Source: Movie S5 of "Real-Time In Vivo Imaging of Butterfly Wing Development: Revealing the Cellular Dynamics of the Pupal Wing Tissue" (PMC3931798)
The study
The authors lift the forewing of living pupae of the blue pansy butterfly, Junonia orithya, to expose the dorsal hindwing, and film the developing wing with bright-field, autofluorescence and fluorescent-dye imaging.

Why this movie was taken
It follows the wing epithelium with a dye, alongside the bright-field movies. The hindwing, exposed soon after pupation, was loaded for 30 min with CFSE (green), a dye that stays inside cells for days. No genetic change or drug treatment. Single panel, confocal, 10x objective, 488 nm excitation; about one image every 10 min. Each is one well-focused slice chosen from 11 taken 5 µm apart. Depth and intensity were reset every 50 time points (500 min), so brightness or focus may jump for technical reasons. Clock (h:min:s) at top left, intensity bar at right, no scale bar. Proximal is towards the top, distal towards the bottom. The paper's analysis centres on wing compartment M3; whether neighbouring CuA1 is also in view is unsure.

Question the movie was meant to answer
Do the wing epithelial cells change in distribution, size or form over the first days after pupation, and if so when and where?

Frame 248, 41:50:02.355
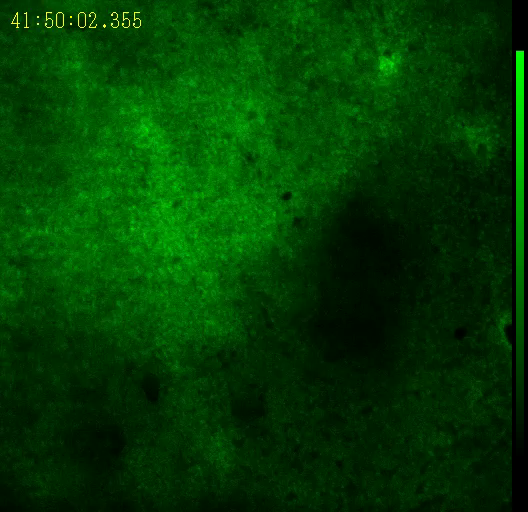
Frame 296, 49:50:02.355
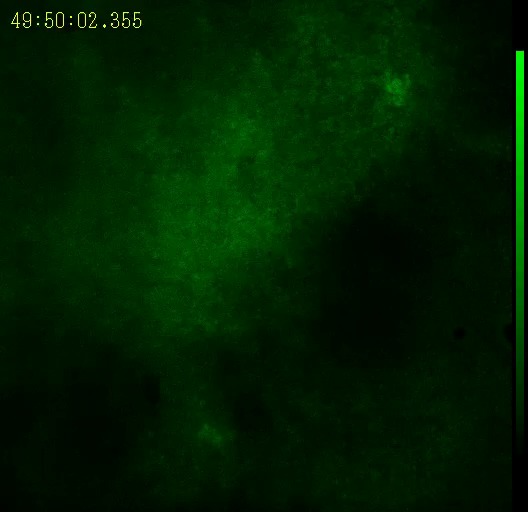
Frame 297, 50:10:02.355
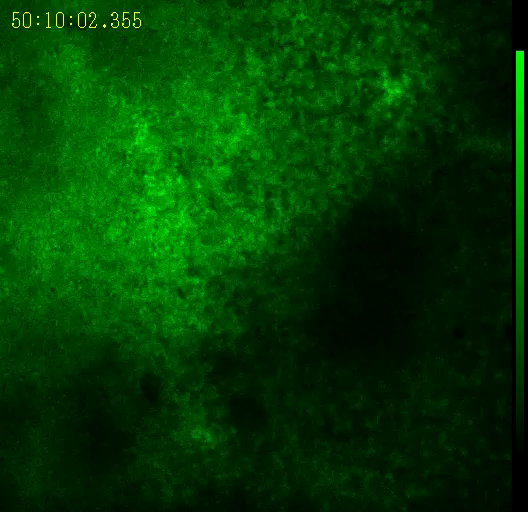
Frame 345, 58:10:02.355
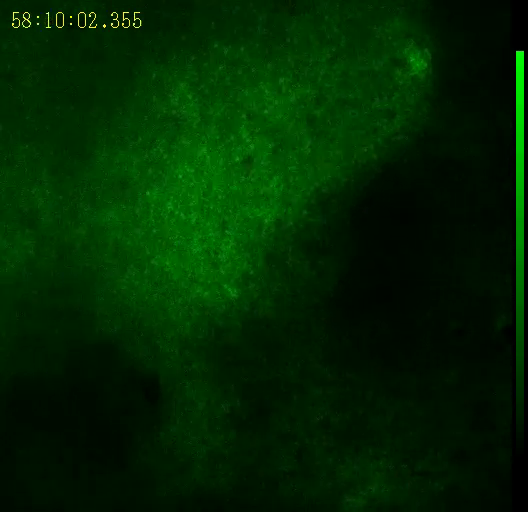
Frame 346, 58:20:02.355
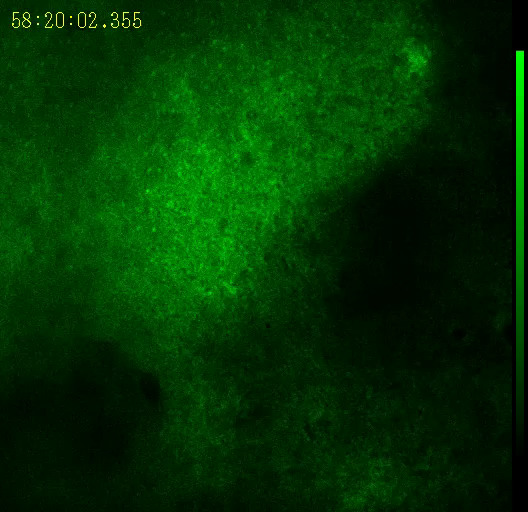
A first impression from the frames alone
The wing pulses keep a fixed six-frame phase for about 20 hours, including across a skipped time point. My notes read the brief sideways displacements as tissue contractions because regions move unequally and fixed pits do not follow. Converting the individually logged times to frames (42:50, 44:50, 49:50, 51:00, 52:00, 54:00, 55:00, 58:00, 59:00, 62:00, 63:00) gives 254, 266, 296, 302, 308, 320, 326, 344, 350, 368 and 374. All are spaced by multiples of six frames. The interval across the 50:00 reset is 70 min by the clock but still six frames. A free-running tissue rhythm should drift against the frame count, and a strict 60 min rhythm should have shifted by one frame there. The wing may have a very regular pulse that happened to slip once, its motion may be driven by a cycle of the microscope or incubator, or the movie encoding may add the jump. Some expected slots show no logged event, and my list holds mainly the clearest ones. Either answer matters: an unusually precise hourly rhythm, or a correction to the contraction claim.

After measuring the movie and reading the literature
Near-hourly wing twitches line up with the camera
In one living butterfly pupa the wing twitched about once an hour for almost a day, with the largest movement on the same picture of every six in 21 of 23 cycles, but filming every ten minutes cannot show whether the twitches follow the clock or the picture count.

The tests that would settle the cause, denser filming, a changed laser schedule and the acquisition log, could not be run; this is one pupa and one skipped time point.

The pupal wing of this butterfly contracts slowly on days two and three. Tracking every frame, I found the tissue almost still until about frame 250, then brief sideways jumps of up to about 12 pixels, mostly recovered by the next picture. The upper left moves most, the centre-right least, and a dark pit hardly moves in the early events, though it cannot be followed later. In 21 of 23 six-frame cycles the largest jump falls on one frame phase, 15 of 15 after the skip. The average jump there is 4.7 pixels, against 0.3 to 1.5 at other phases. The lock is not exact: 15 of 35 jumps above 1.5 pixels are off that phase, mostly one frame away.

Encoding is unlikely: no such cadence exists in sharpness or unchanged blocks. The autofluorescence movie S3 shows pulses about 80-100 minutes apart with no lock (35 peaks, 15/9/11 by frame mod 3).

The skip is weaker evidence than it seems. A steady rhythm near 60.7 minutes passes within five minutes of every locked frame, across the extra ten minutes too, and frame and clock rhythms fit about equally (0.654 and 0.639). But my tests also count against that reading. It needs a finely tuned period: 17% of simulated runs lock at 60.5 minutes with one minute of jitter, 1% with three, and under 1% if any period from 50 to 70 minutes is allowed. Some pulses visibly come minutes early. The remnant of motion ten minutes after the peak grew after the skip, where the clock reading predicts it should shrink, although development could also cause that.

The paper reports the contractions, with 9 to 17 per ten hours and example pairs 65 and 99 minutes apart, but plots nothing of the kind from this movie. A related butterfly contracts once or twice an hour at this age. Hourly pulses are therefore known; only their steadiness and phase in this pupa are new. S3 loses the same 500-minute points, so the gap belongs to file handling.

I favour a free-running contraction rhythm just over an hour, seen by a ten-minute strobe (about 50%), then coupling to imaging (22%) and an instrument cycle (15%). Filming at 1-minute intervals, and with stacks every 11 or 13 minutes, would decide: a free rhythm keeps its minutes, an imaging-driven one its count.

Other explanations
1. Coupling to imaging (each laser stack nudges an excitable tissue or animal, which fires at every sixth stack), about 22%. For: phase by frame count unchanged across the skip; low chance of an accidental lock. Against: no direct evidence; one skip only; a simple one-hour refractory time would have fired at 50:50 (frame 301), but the main jump was at 302; pulses at 289 and 313 came early. S3 was exposed every minute and cannot test it.
2. Instrument, incubator or room cycle, about 15%. For: near-exact period. Against: an hourly clock-driven cycle should shift one frame at the skip; tissue moves unequally while pits hold still early; absent before frame 250 and in S3. A cycle counted in exposures is not excluded.
3. The 50:00 gap is not a real 10 min, about 10%. S3 also lacks 500-min-multiple time points such as 50:00 and 58:20, so the gap belongs to file boundaries; stamps look like real times, but there is no log.
4. Movie encoding, about 2%. Against: no 6- or 12-frame cadence in sharpness or unchanged blocks; frames before 250 still; S3 shows no lock. Key-frame data were not available.
5. A faster rhythm aliased to 60 min: 20 or 30 min would show at other phases and does not; 12 min contradicts the paper's maximum of 17 per 10 h. About 1%.

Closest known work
PMC3931798 (source, opened): the same pulses; only counts and two example intervals, none from S5.
PMC8320941 (Zizeeria maha, opened at passages; nearest other paper): 1-2 contractions per h at 19-65 h, so hourly pulses at this age are known; different species, bright-field, no regularity or phase test.
PMC6237780 (twelve species, opened at passages): such contractions are general; no intervals in the passages read.
PMC4445562 (J. orithya calcium waves, opened at passages): waves every 5-10 min at the same laser setting; says long laser observation may damage pupae; no hourly rhythm.
PMC3061581 (Manduca pupa MRI, abstract only): coelopulses, a possible body-driven source.
Left as new: only the steadiness and frame phase of the pulses in one pupa.

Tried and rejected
Codec cadence at 6, 12 and other lengths: none early; late frame-difference peaks are the pulses. Reading the sign reversal as pure drift of pulse timing: rejected as sole cause because the remnant reverses too by 356-374. Remnant-fraction test for a phase shift at the skip: came out against the clock model. S1 period: peaks at 59-66 min in some windows, too weak to rely on. S6 too coarse. S4 intervals mostly 40-56 frames, but 2 or 5 min per frame is not stated for that movie. First run over all movies gave no output and was split.

